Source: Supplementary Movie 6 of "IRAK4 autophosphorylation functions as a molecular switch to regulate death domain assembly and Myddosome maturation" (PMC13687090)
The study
The authors film mouse EL4 cells on supported lipid bilayers carrying IL-1β and ask how the kinase domains of IRAK family proteins affect building of the Myddosome, a signalling complex containing MyD88 and IRAK proteins.

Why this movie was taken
It follows a truncated IRAK1 that has the kinase domain but no death domain (IRAK1-ΔDD), tagged with mScarlet, in IRAK1-knockout cells expressing MyD88-GFP. Top row: DMSO control. Bottom row: IRAK4 kinase inhibitor, 20 µM. Left column: MyD88-GFP; the methods describe a single reference image taken before the recording. Right column: IRAK1-ΔDD-mScarlet, imaged continuously by single-molecule TIRF with 200 ms exposures. Both channels are shown with signal dark on a light background. Coverslips carried a chromium grid to limit sideways movement of MyD88 puncta. The printed clock runs from 0 to 60 s, about 0.2 s per frame. The length of the red scale bars is not stated for the movie.

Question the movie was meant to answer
Does IRAK1 lacking its death domain appear at the membrane, where relative to MyD88 puncta and for how long, and does this differ between the two treatments?

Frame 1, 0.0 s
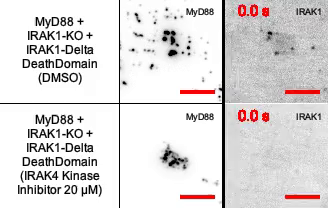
The system is the start of IL-1 signalling. On an EL4 cell, IL-1β on the bilayer engages IL-1 receptors, whose cytoplasmic TIR domains draw in MyD88. From other work, MyD88 death domains stack into a helical oligomer, IRAK4 death domains add on, and IRAK1 normally docks through its own death domain; in EL4 cells only a subset of MyD88 puncta, mostly larger and longer-lived ones, recruits IRAK4 and IRAK1 (PMC8105725). Gathering IRAK4 on MyD88 lets its copies trans-autophosphorylate, although IRAK4 can be active before stimulation (PMC5460469). Here IRAK1 has lost its docking domain and the cells have no full-length IRAK1, so any IRAK1-ΔDD recruited must be held some other way, perhaps through its kinase domain contacting IRAK4. Inhibiting IRAK4 tests whether this depends on IRAK4 activity.

MyD88 has already assembled in both cells: large clusters with many scattered puncta in DMSO, and a compact group under inhibitor. MyD88 clusters can therefore exist with the drug present, as in macrophages, where IRAK4 inhibition stabilised MyD88–IRAK4 complexes (PMC6166714). In the DMSO cell, IRAK1-ΔDD already sits at the membrane in a handful of puncta. Four line up with MyD88 assemblies, three large clusters and one small punctum, though many other MyD88 puncta have none; an outlying spot has no obvious partner. The weak haze between them is probably unbound protein near the membrane. The inhibited cell shows no distinct IRAK1-ΔDD puncta, but one frame cannot exclude brief visits, and expression or display contrast may differ between cells.

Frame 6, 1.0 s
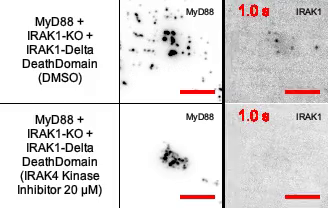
In the DMSO cell, IRAK1-ΔDD is exchanging at MyD88 assemblies within a second, so the truncated protein appears to be held weakly and reversibly. The strong pair at one edge of the central MyD88 group lasts about 0.6 s, then drops abruptly to faint remnants by 0.8 s. Such a sudden loss fits one or a few molecules unbinding, though mScarlet bleaching or blinking could look the same. At 0.8 s a new punctum appears over a neighbouring large MyD88 cluster and is still there at 1.0 s, which suggests fresh binding from the cytosol or a molecule rebinding next door. A weaker signal at the lowest central cluster fades and returns, while one near a small MyD88 punctum stays in place.

The outlying spot without a MyD88 partner shifts outward, mostly in the first 0.4 s. This suggests it is not anchored to a fixed assembly.

The inhibited cell still recruits no distinct IRAK1-ΔDD puncta, consistent with a need for IRAK4 activity, but one second is a short sample.

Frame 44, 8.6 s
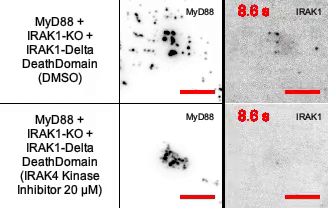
In the DMSO cell, the MyD88 assemblies act as lasting docking sites while individual IRAK1-ΔDD molecules come and go. The lowest large cluster holds a punctum at 2.2 s, has none distinct at 3.6 and 4.8 s, regains one by 6.0 s, is strong at 7.4 s and weaker at 8.6 s. The upper pair dims and brightens too, and small assemblies beside the group are occupied only at times. Signal returning to the same places argues against bleaching alone and fits repeated binding, although mScarlet blinking could contribute. By 8.6 s the four main puncta all overlie large MyD88 clusters. So far the large clusters are occupied in about half the frames and the two busiest small puncta in about a quarter, as expected if more MyD88 copies offer more binding sites.

The outlying spot behaves differently. It drifts outward until 1.8 s, returns, and by 4.4 s has moved sideways, before coming back, all without losing brightness. It is therefore mobile rather than anchored, perhaps a vesicle or aggregate carrying IRAK1-ΔDD. A dimmer outlying spot without a MyD88 partner appears at about 6.5 s and stays.

Under IRAK4 inhibition, one punctum appears over the MyD88 group in the single frame at 8.6 s. It stands clear of the noise, so recruitment is probably strongly reduced rather than abolished.

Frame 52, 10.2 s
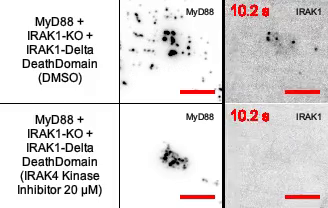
In the DMSO cell, IRAK1-ΔDD redistributes among MyD88 assemblies that had already formed, consistent with rapid, reversible docking. The left edge of the central group changes most: one large cluster carries a clear punctum at 9.4 s, little at 9.6 s and a strong one from 9.8 s onward, while the cluster above it brightens by 10.2 s. The elongated central cluster fills at 9.6 s, in the very frame when the left edge dims, and the lowest cluster loses its distinct signal after 9.6 s. These opposite changes argue against uniform bleaching or a focus shift, though blinking could still contribute.

A small MyD88 punctum beside the group also gains signal, strong at 9.2 s, faint by 9.6 s and strong again by 10.0 s. Its peak rivals those on large clusters, although over the movie so far small puncta have been occupied less often. Cluster size may therefore set how many docking sites are offered more than how well each one holds; available active IRAK4 could matter too. The mobile outlying spot persists throughout, unlike these brief visits.

Under inhibitor, the single-frame punctum is gone by 8.8 s and no distinct one follows, so any docking there lasted less than about 0.4 s.

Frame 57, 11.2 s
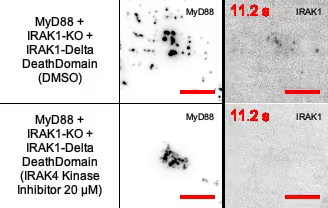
In the DMSO cell, IRAK1-ΔDD leaves the left-edge MyD88 clusters one at a time while others gain it, so each assembly appears to bind and release independently. The upper left-edge punctum fades by 10.4 s, but the one below stays strong until 10.8 s, weakens at 11.0 s and is faint by 11.2 s. That occupancy, which began at 9.8 s, lasts a little over a second, and its graded decline suggests several molecules were present, or one leaving partway through an exposure. Bleaching could also end such signals.

New visits are shorter: weak puncta touch central clusters at 10.8 s, the upper pair at 11.0 s, and the elongated central cluster at 11.2 s. The small MyD88 punctum beside the group loses its signal at 10.6 s and regains it by 10.8 s.

The outlying spot and a fainter one persist without clear MyD88 partners, and both creep slowly through this interval. They may be a different population, perhaps vesicle-associated or autofluorescent, rather than Myddosome-docked IRAK1-ΔDD.

The inhibited cell still shows no distinct puncta.

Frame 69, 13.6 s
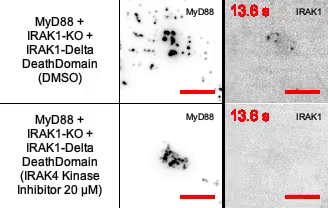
In the DMSO cell, IRAK1-ΔDD keeps moving its occupancy around the MyD88 group, consistent with a short-lived kinase-domain contact that forms again and again on lasting scaffolds. The elongated central cluster carries a strong punctum at 12.0 s that is gone by 12.4 s, when one of the upper pair becomes the strongest site and the lowest cluster is weakly occupied. The elongated cluster refills at 12.6 s, and by 12.8 s signal spreads over the upper pair and left edge. The left-edge cluster then strengthens by 13.6 s. So does a small neighbouring MyD88 punctum, empty at 13.0 s and occupied again from 13.2 s, one already visited earlier in the movie. Small assemblies thus hold strong signal when occupied, though less often than large clusters.

Both outlying spots disappear between 11.2 and 11.6 s, the fainter by 11.4 s and the brighter two frames after it began to dim, and neither returns. Unbinding, bleaching or leaving the TIRF field could explain this. Their near-coincidence is unexplained, but docked puncta and haze carry on, so focus was not lost.

The inhibited cell still shows no distinct IRAK1-ΔDD puncta, which extends the contrast between treatments.

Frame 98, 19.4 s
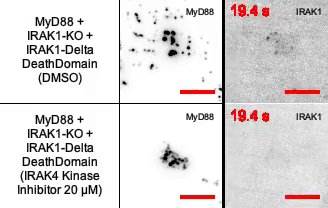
In the DMSO cell, IRAK1-ΔDD continues to visit the same MyD88 assemblies, so they still offer usable docking sites nearly 20 s into recording. The right-hand upper cluster is strong from 14.0 to 14.4 s, then occupancy is weak almost everywhere at 14.6 s. By 15.6 s the upper pair, the left edge and the small MyD88 punctum beside the group are strong, and a second small punctum next to it is occupied too. Both small sites are faint or empty by 17.4 s, when the elongated central and lowest clusters carry signal. The right upper cluster becomes the strongest site at 18.4 s, the lowest at 18.8 s and the left edge at 19.0–19.2 s, each within a few frames. Such recovery after dim moments suggests cytosolic molecules keep replacing those that unbind or bleach, and most strong peaks last well under a second.

Under IRAK4 inhibition, a punctum appears over the MyD88 group in the single frame at 18.4 s. Like the one at 8.6 s it is dim but clear of the noise, although at a different place within the group, so IRAK1-ΔDD probably still docks there rarely and very briefly.

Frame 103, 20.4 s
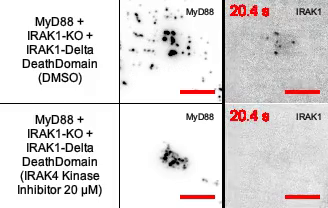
In the DMSO cell, IRAK1-ΔDD goes from sparse to widespread occupancy of the MyD88 group within one second, with each assembly filling on its own schedule. The elongated central cluster gains a strong punctum at 19.6 s, which weakens by 20.0 s and is faint by 20.2 s, a visit of roughly half a second. A separate punctum at its lower end is already visible at 19.8 s, while the first is still strong, so this looks more like a second molecule binding than one sliding along the scaffold.

The lowest cluster strengthens from 19.6 to 20.0 s and stays strong, perhaps because several molecules accumulate there. The left edge and left upper cluster weaken as the right upper cluster brightens. A small MyD88 punctum beside the group gains strong signal within one frame at 20.2 s, with no visible approach along the membrane, which suggests capture directly from the cytosol, although recovery from a dark mScarlet state remains possible.

The inhibited cell shows no distinct puncta.

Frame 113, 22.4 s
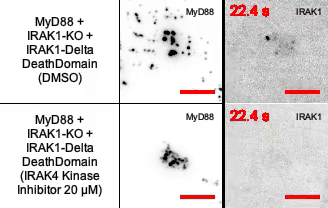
In the DMSO cell, IRAK1-ΔDD briefly fills much of the MyD88 group, then concentrates on one assembly, consistent with independent, short-lived docking at each scaffold. By 21.0 s the upper pair, the left-edge cluster and the lower end of the elongated central cluster are all strong. By 21.4 s the left edge and central cluster are faint, while both upper sites remain. Only the left one of that pair is still strong at 21.8 s, and it is faint by 22.0 s, so neighbouring scaffolds release the protein, or its mScarlet bleaches, separately.

The left-edge cluster then goes from weak at 22.0 s to the strongest signal of this interval at 22.4 s, as most other sites dim. That intensity suggests several molecules sharing one MyD88 assembly, although blinking recovery could contribute. The small MyD88 punctum occupied at 20.4 s empties by 20.8 s, and its neighbour is occupied at 21.0 s.

The inhibited cell still shows no distinct IRAK1-ΔDD puncta.

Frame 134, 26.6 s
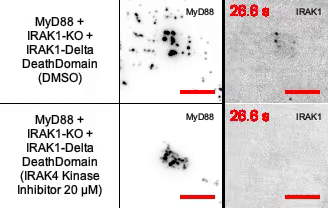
In the DMSO cell, the MyD88 assemblies are reused as docking sites: IRAK1-ΔDD thins out on one and later builds up on the same one. The left-edge cluster, strongest at 22.4 s, steps down over about a second to a weak remnant by 23.6 s, as if several molecules left in turn, is strong again at 25.2 s, flickers at 26.0 s and is empty by 26.6 s. Meanwhile the lowest cluster peaks at 23.8 s, and by 24.4 s the right-hand member of the upper pair and a small MyD88 punctum beside the group are occupied. Most docked signal is low at 26.0 s, yet the diffuse haze remains, probably a nearby unbound pool. By 26.6 s the upper site and the elongated central cluster are both strong, consistent with rebinding, though blinking could contribute.

A new outlying spot appears at 25.6 s and stays put at steady brightness through 26.6 s, with no MyD88 partner in the reference image. It could mark an assembly formed later, or protein unrelated to Myddosomes.

Under IRAK4 inhibition, IRAK1-ΔDD still forms no distinct puncta.

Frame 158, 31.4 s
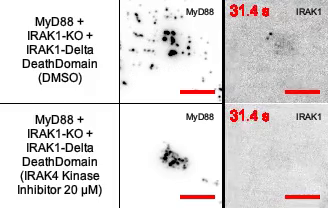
In the DMSO cell, IRAK1-ΔDD still reaches strong occupancy on MyD88 assemblies half a minute into recording, so fresh molecules probably keep replacing those that unbind or bleach. By 27.4 s it spreads over both upper clusters, the elongated central and lowest clusters, and one small MyD88 punctum beside the group. At 28.2 s the central cluster is strongest, then faint by 29.0 s, when another small punctum dominates. That punctum is weaker at 29.8 s, strong again at 30.6 s and faint at 31.4 s, so even a small assembly can apparently be reused within seconds, although mScarlet blinking could contribute. By 31.4 s signal concentrates on the left upper cluster and the left-edge cluster beside it.

The outlying spot holds nearly constant brightness, dips at 28.2 s, is bright at 28.4 s and is lost by 28.6–28.8 s. Its stay of about 3 s is longer than most docked visits, and its steady level with a sudden end fits one or a few molecules. Bleaching and unbinding cannot be separated.

Under IRAK4 inhibition, no distinct IRAK1-ΔDD puncta form over the MyD88 group, extending the treatment contrast.

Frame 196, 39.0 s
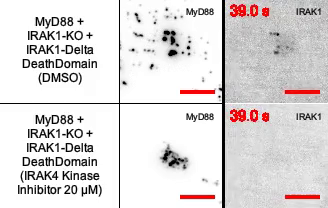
In the DMSO cell, the MyD88 assemblies nearly empty and then refill at the same places, so the docking sites outlast the IRAK1-ΔDD molecules visiting them. IRAK1-ΔDD shifts from the left upper cluster at 31.4 s to the left-edge and elongated central clusters at 34.0 s. By 35.2 s the left upper cluster is strongest again, and a small MyD88 punctum beside the group is occupied. At 36.4 s little remains except on the right upper cluster, but the lull is brief: the left upper cluster and the lower end of the elongated one carry signal again at 36.6 s, and by 37.8 s the left upper and left-edge clusters and the same small punctum are occupied. The haze is unchanged during the gap, so loss of focus is unlikely; independent short visits probably just happened to end together, and nearby unbound protein then rebound. mScarlet blinking could contribute.

By 39.0 s the right upper and lowest clusters dominate, while the left edge has emptied. A dim spot sits for under a second around 34.2–34.8 s close to a weak MyD88 punctum well outside the group, and a one-frame spot at 39.0 s lacks a clear partner.

The inhibited cell still shows no distinct IRAK1-ΔDD puncta, continuing to support dependence on IRAK4 activity.

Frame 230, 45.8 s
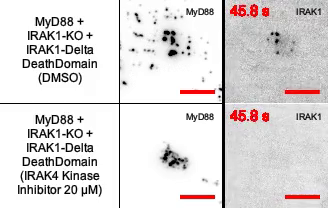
In the DMSO cell, the MyD88 assemblies still capture IRAK1-ΔDD late in the recording: by 45.8 s both upper clusters, the elongated central cluster and the lowest cluster are occupied at once. Such strong signal after 45 s of imaging suggests that unbleached protein keeps arriving from the cytosol. The elongated central cluster is strongly occupied at 40.2 and 41.2 s, has signal only at its lower end by 42.4 s, is briefly reoccupied at 42.8 s, is empty from 43.2 to 43.6 s and fills again from about 44.0 s. Blinking cannot be excluded, but rebinding to a lasting scaffold fits better.

The lowest cluster looks almost constantly occupied, yet it empties for single frames at 42.0 and 43.0 s, and its punctum sits toward one end at 42.4 s but elsewhere in the same MyD88 footprint from 42.6 s and after the second gap. Its high occupancy is therefore probably a succession of molecules at different docking sites. A small MyD88 punctum next to it is visited at 43.4 s, and others beside the group gain weaker signal by 44.6–45.8 s.

The inhibited cell still recruits no distinct IRAK1-ΔDD puncta.

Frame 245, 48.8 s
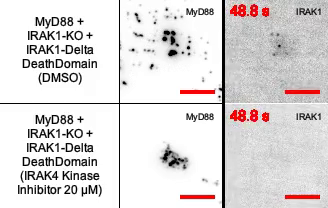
In the DMSO cell, IRAK1-ΔDD unloads from the assemblies that were full together at 45.8 s, each on its own schedule, as expected for independent short-lived docking. The elongated central cluster drops to weak signal by 46.4 s but is reoccupied around 47.0 and 47.8 s, and the right upper cluster dims at 46.6 s, rebrightens at 47.0 s and declines again. The left upper cluster holds signal in every frame until 48.6 s and becomes faint by 48.8 s; that could be one longer stay or several molecules replacing each other. A small MyD88 punctum beside the group is occupied from 46.8 to about 48.2 s and empty by 48.4 s. The left-edge cluster fills by 48.4 s and is lost by 48.8 s, although bleaching or blinking could also end such visits.

By 48.8 s the strongest punctum lies at the lower end of the elongated cluster, and signal on the lowest cluster sits toward its left end. These shifts within a footprint again suggest several docking sites per assembly.

The inhibited cell still recruits no distinct puncta.

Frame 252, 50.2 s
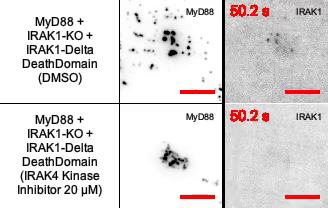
In the DMSO cell, IRAK1-ΔDD moves from the lower assemblies to the upper part of the MyD88 group and then thins out, as expected if each scaffold loads and unloads separately. The strong punctum at the lower end of the elongated cluster drops to a remnant within one frame, by 49.0 s, fitting one or a few molecules unbinding or bleaching. The upper end of that cluster gains signal at 49.0 s and is strong by 49.2 s. This could be a second molecule binding or a nearby rebinding event.

Both upper clusters are strong at 49.6 s, but only the right one remains so at 49.8 s, before it also weakens. The left-edge cluster, empty since 48.8 s, is clearly reoccupied by 50.0 s. A small MyD88 punctum beside the group holds signal from 49.6 to 50.2 s, so its visit lasts at least about 0.6 s, comparable to visits at large clusters.

The inhibited cell still recruits no distinct puncta.

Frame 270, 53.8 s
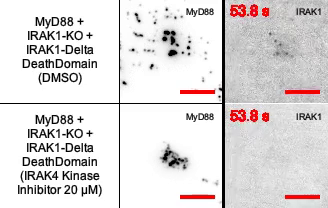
In the DMSO cell, IRAK1-ΔDD keeps swapping between assemblies, and this interval ranges from busy to nearly empty. Early on, the left-edge, elongated central and right upper clusters are strong at 50.4–50.6 s, and at 50.8 s signal is spread, but weaker, over both upper clusters and the central one. By 51.4 s the upper pair has emptied, while the lowest cluster and a small punctum next to it are occupied. Docked signal is lowest at about 52.2 s. Another small punctum carries signal at 51.4 s, and its neighbour at 52.0 and 52.6 s, so each probably loads independently. Their visits are moderate and occasional rather than as frequent as those to the large clusters.

The lowest cluster is occupied at 52.6 s, without a clear punctum at 53.2 s and occupied again at 53.8 s, consistent with rebinding, though blinking could contribute. The left upper cluster has signal at 52.6 and 53.8 s but is only faint between, so this is more than one visit or blinking.

IRAK1-ΔDD also reaches beyond the group: at 51.2 s a clear punctum lies for one frame on a bright scattered MyD88 assembly that had almost no earlier signal, and weaker outlying spots appear for about a second around 51 s. Scattered assemblies can therefore recruit it, but rarely.

The inhibited cell still recruits no distinct puncta, so the contrast holds after nearly 54 s.

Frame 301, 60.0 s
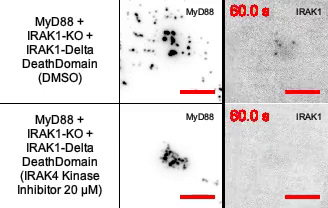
In the DMSO cell, IRAK1-ΔDD is still cycling on and off MyD88 assemblies as the recording ends, so a pool of unbleached protein and usable docking sites both remain after a minute. The haze between the puncta has faded by roughly a third since the start, as expected if the nearby pool slowly bleaches, while visits continue. The elongated central cluster carries the strongest punctum at 54.8 s. By 55.8 s the right upper cluster dominates instead, and at 56.8 s weaker signal is spread over nearly all the large clusters. The group is almost empty at 58.4 s and dim at 59.0 s, yet the right upper cluster is strong at 59.6–59.8 s and the central and lowest clusters are occupied at 60.0 s, consistent with rebinding, though blinking could contribute. The uppermost small punctum beside the group has signal at 55.8, 58.0, 59.2 and 59.8–60.0 s, with empty frames between, so these are repeated short visits.

The inhibited cell still shows no distinct puncta. Across the minute, the contrast supports reversible IRAK1-ΔDD recruitment to MyD88 without its death domain, probably requiring IRAK4 activity. One cell per treatment, with possible differences in expression or display contrast, cannot prove that, nor show whether the drug blocks binding or shortens it.

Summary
In IL-1 signalling, engaged receptors recruit MyD88, which oligomerises and, from other work, brings in IRAK4 and then IRAK1 through death domains. Here MyD88 had already assembled in both cells when recording began, so the movie tests whether IRAK1-ΔDD can join without its usual docking domain. In the DMSO cell it did so repeatedly. Puncta sat on the central MyD88 clusters at 0 s, and some were lost within a second. Occupancy then moved between assemblies throughout, each largely independent of its neighbours: the group was fullest at 21.0 s, the left-edge cluster was strongest at 22.4 s, the group almost emptied at 36.4 s and began refilling one frame later, four large clusters were occupied together at 45.8 s, and several sites were still occupied at 60.0 s. This fits weak, reversible docking on longer-lived scaffolds, with fresh protein probably replacing molecules that unbind or bleach. Under IRAK4 inhibition, MyD88 was clustered, but IRAK1-ΔDD gave only two clear puncta, each for a single frame, at 8.6 and 18.4 s.

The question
Largely answered for these two cells. IRAK1-ΔDD does reach the membrane in the DMSO cell, mostly over the central MyD88 clusters and the small puncta beside them. Large clusters are occupied in about half of all frames, the two busiest small puncta in about a fifth. More than half of the visits last 0.4 s or less, about a fifth last a second or more, and few exceed 2 s. Noise can split visits, longer ones may be several molecules in succession, and bleaching or blinking could shorten apparent stays. With each cell judged against its own background noise, nearly every DMSO frame contains a clear punctum, against one or two of 301 frames under inhibitor. The two inhibited events both lie on the MyD88 group, so docking there is probably rare and brief rather than absent. A companion movie from the same study agrees with a role for IRAK4 activity: full-length IRAK1 is seen at about 60% of IRAK4 puncta with normal IRAK4, but at about 2% when IRAK4 carries the K213A/K214A mutation. One cell per treatment and unknown expression mean that dependence on IRAK4 activity is supported, not proven.

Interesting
First, docking is selective. Small MyD88 puncta beside the central group are used repeatedly, while most scattered ones elsewhere show no visits in a minute, even bright ones; one bright scattered assembly was clearly visited, at 51.2 s. In other EL4 work only a subset of MyD88 puncta, mainly larger and longer-lived ones, recruits IRAK4 and IRAK1 (PMC8105725). The scattered ones may lack active IRAK4, or belong to a neighbouring cell lacking IRAK1-ΔDD. The pattern is fairly clear, its cause uncertain. Imaging IRAK4 or phospho-IRAK4 with cell outlines would test this.

Second, a diffuse IRAK1-ΔDD haze lies between the central clusters and the small puncta and fades by roughly a third over the minute. A much weaker haze also overlies the MyD88 group under inhibitor. It could be unbound protein where the membrane lies close, visits too brief to resolve, or MyD88-GFP signal leaking into this channel. Confidence is low to moderate. Faster imaging, a membrane marker and matched expression would separate these.

Third, puncta appear at different places within one MyD88 footprint (lowest cluster, 42.4–42.6 s), suggesting several docking sites per assembly. Confidence is moderate, because the MyD88 image is a single reference and assemblies could shift. In contrast, the bright outlying spot of the first 11 s wandered freely and had no MyD88 partner, so it was probably not docked to a Myddosome. Simultaneous two-colour tracking with a more photostable dye would test both.

